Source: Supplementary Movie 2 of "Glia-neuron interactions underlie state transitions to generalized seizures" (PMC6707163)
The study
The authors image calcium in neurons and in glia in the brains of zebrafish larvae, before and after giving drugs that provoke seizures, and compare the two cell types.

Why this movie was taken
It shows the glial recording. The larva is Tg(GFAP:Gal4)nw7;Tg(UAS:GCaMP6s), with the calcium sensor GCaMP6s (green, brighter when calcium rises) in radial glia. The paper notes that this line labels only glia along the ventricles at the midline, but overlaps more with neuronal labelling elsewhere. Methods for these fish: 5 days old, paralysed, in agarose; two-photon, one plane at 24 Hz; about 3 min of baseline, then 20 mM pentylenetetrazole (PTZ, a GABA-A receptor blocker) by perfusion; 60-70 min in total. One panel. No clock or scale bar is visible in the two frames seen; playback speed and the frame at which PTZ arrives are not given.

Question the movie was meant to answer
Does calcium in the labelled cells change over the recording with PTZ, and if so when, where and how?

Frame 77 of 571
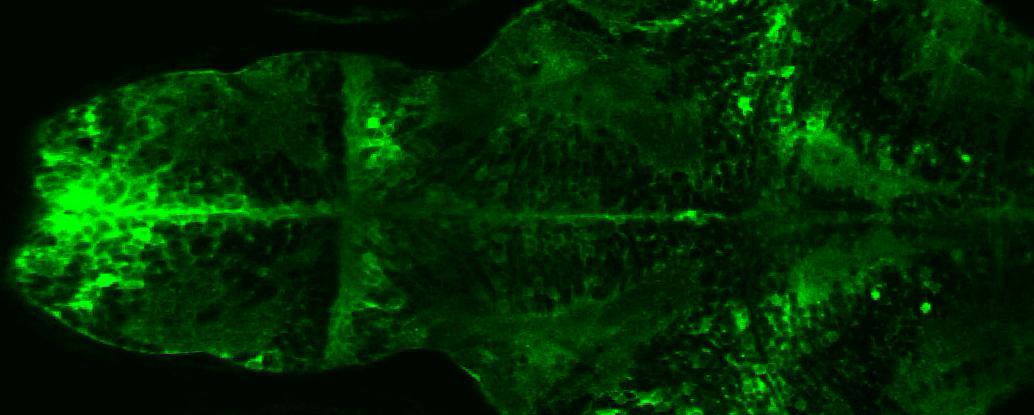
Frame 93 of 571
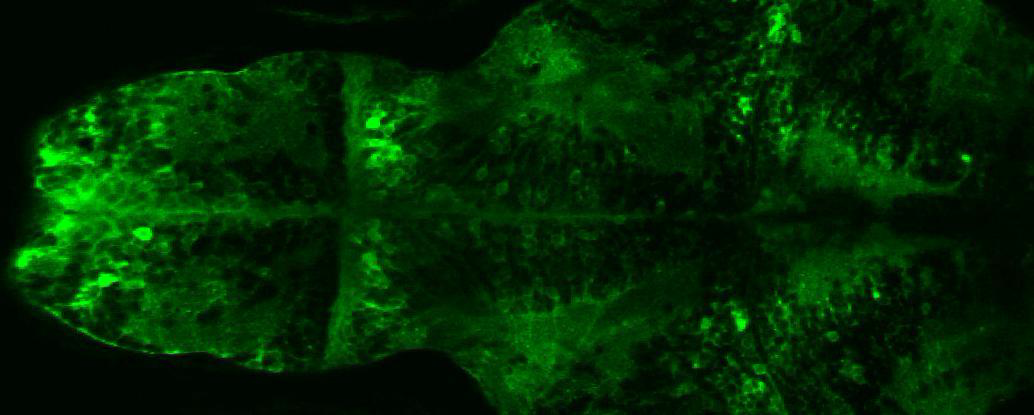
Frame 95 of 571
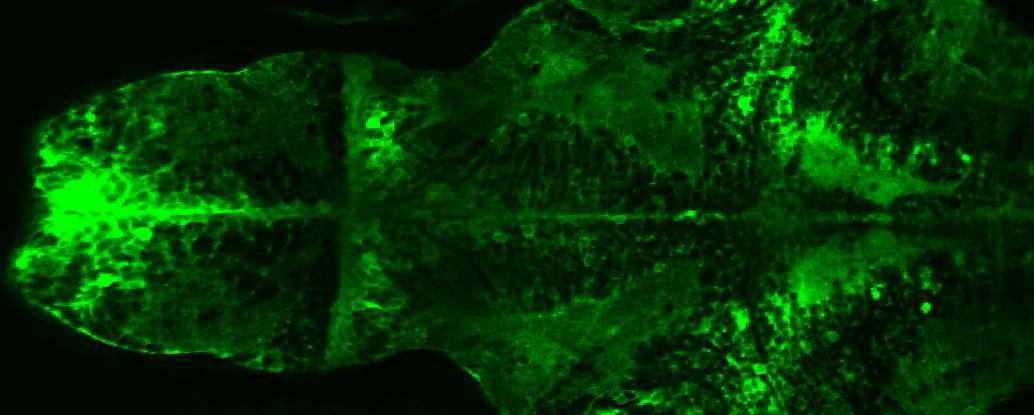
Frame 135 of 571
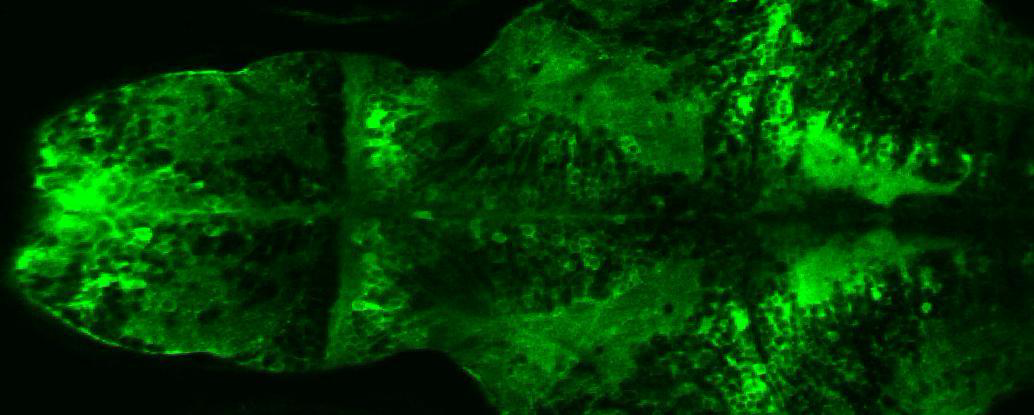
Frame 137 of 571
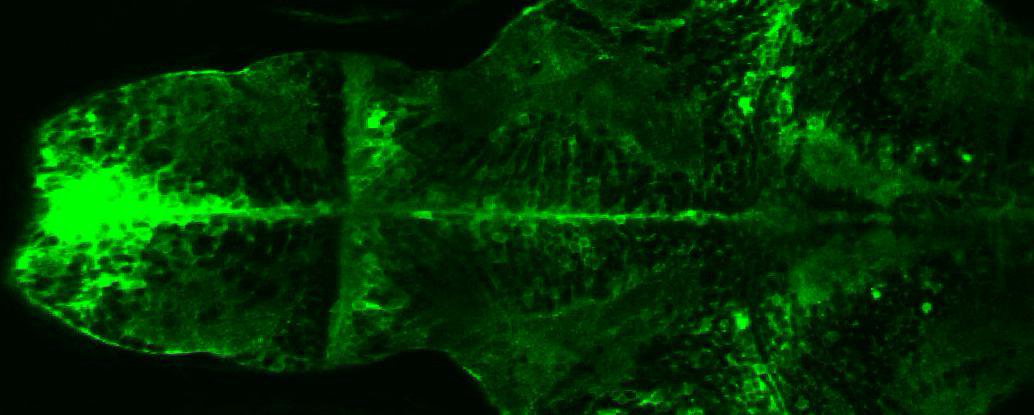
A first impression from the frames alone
Telencephalic neuropil darkens as its glia surge, without having burst. Hindbrain neuropil may dim because it has just fired and is exhausted. Telencephalic neuropil stays out of the early bursts, yet it dims as the forebrain glia rise (compare 73 with 77, 93 with 98, 135 with 137, 131 with 163) and recovers from about 80 after the first surge. Local exhaustion cannot easily explain this. Glial uptake, ATP converted to adenosine, glia-driven inhibition or a brain-wide neuromodulator could be silencing it. PTZ should weaken a route through GABA-A receptors.

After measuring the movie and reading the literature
Forebrain nerve fibres dim during glial surges
In one drugged zebrafish larva, all six waves of glial calcium that we counted before the first seizure came with a brief calcium fall of about a fifth in the outer forebrain nerve-fibre zone, which hardly joined the preceding burst; whether the glia cause the fall could not be tested.

What cannot be settled comes first. No movie here shows whether glia cause the dimming, and the frames are too sparse to order the two. A test of whether the telencephalon falls before its glia rise came out against that idea.

What is seen is solid for one fish. In 6 of 6 glial surges between frames 75 and 198, lateral telencephalic neuropil falls on both sides by 14-24% at its lowest. A tighter patch averages -22% over the next three frames, lower than any of 20,000 random draws. It recovers within about six frames. Sub-pixel shifts outlast the dip, the background is flat, and glare from glia would brighten the neuropil.

The argument against local exhaustion survives in a narrower form. The lateral neuropil rises only 3-17% beforehand, but the medial telencephalic cell zone brightens 10-24% in 6 of 6 burst frames, so the telencephalon is not wholly outside the bursts. Seven other neural bursts with little or no glial rise were followed by a lateral fall in only one case. Habenula and an anterior tectal patch dim too, so the effect is not special to the telencephalon.

Repetition is thin. In Movie 1, with neurons labelled, the one preictal event with a visible glial surge drops about 40%, but the nine-burst average is marginal (p=0.07-0.09). In Movie 4, one of four surges dims clearly and one does not. In Movie 3, 1 of 10 bursts is followed by a fall.

On cause, the evidence is split. Two of six Movie 2 events already dim in the burst frame, and those are the two whose glia had clearly begun to rise: this fits glial action. Yet dip size does not follow glial rise, the telencephalon recovers while glia stay 50-70% up, and activating glia excited neurons in the source paper. I infer a shared upstream signal (about 45%) slightly ahead of glial silencing (about 35%).

The source paper already reports the class of event: preictal glial bursts coincide with less activity in thalamic neurons (Fig. 5e, -0.87). It reports late telencephalic recruitment, and in review its authors proposed glial protection of that region. I found no event-locked telencephalic dimming in the figures and passages examined. What is left as new is modest: the same kind of fall in forebrain neuropil that hardly burst. Two-colour imaging at the full 24 Hz, with adenosine block, would settle it.

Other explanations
1. Glia-driven silencing (ATP to adenosine, uptake), about 35%. For: 6 of 6 versus 1 of 7 association; early dips only where glia had already started; an astroglial ATP-adenosine inhibitory route exists in larval hindbrain. Against: early recovery, no size relation with n=6 and only moderate range, 1 of 4 Movie 4 surges clearly dims, glial activation excites in the source paper.
2. Local exhaustion after a burst hidden between frames, about 12%. For: the medial zone rises in 6 of 6 and sampling is sparse. Against: larger lateral rises (+48% at 201) are not followed by a dip; at 116 and 160 the lateral signal falls in the burst frame.
3. Acidification of GCaMP or calcium loss in glial processes within the mixed neuropil, about 5%; not excluded in Movie 2.
4. Focus, movement or absorption, about 3%; sub-pixel shifts persist after recovery, region-selective.
GABA-A: not testable with 1 clear pilocarpine event.

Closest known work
Nearest: PMC6707163, the source (opened). Same drug, same glial line, same reduction during preictal glial bursts, but in thalamic neurons that burst first (a different line). Left as new: the same kind of fall in lateral telencephalic neuropil that hardly burst, 6 of 6 surges in one fish.
PMC12889612 (bioRxiv 2026, opened in part): astrocyte calcium necessary and sufficient for brainwide weakening of visual responses; behaviour, not seizures.
PMC12265949 (opened in part): noradrenaline, astroglial ATP to adenosine, delayed inhibition of hindbrain motor circuits; not preictal, not telencephalon.
PMC9297858 (opened in part): eaat2a mutants with low inter-ictal activity; not event-locked.
PMC6424556 (opened in part): PTZ seizures reported to begin in the telencephalon; no dimming in the passages read.
PMC12227200 (opened in part): low brain activity after PTZ washout; much slower.
PMC11913739 (abstract only): mouse seizure core and low-firing penumbra.

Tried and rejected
Withdrawn from my first report: that the dip begins with the burst before, or without needing, the glia. It rested on Movie 1 frames 36, 51, 64 and 82 (4 of 9 bursts), but the criterion is met at 15% of frames away from bursts, and without 36 the burst-frame mean is +1% (p=0.60); glia at 36 were already +227%. Also, 3 of 6 Movie 2 events are still up (+3 to +10%) in the burst frame.
Rejected: motion/focus; glare or display scaling; 'dip follows any neural burst' (1 of 7 control bursts); 'telencephalon wholly outside the bursts'. Not testable: GABA-A dependence. First Movie 4 ROIs mixed glial cells with neuropil and were replaced. Checks ended in script errors after the quoted numbers were printed.

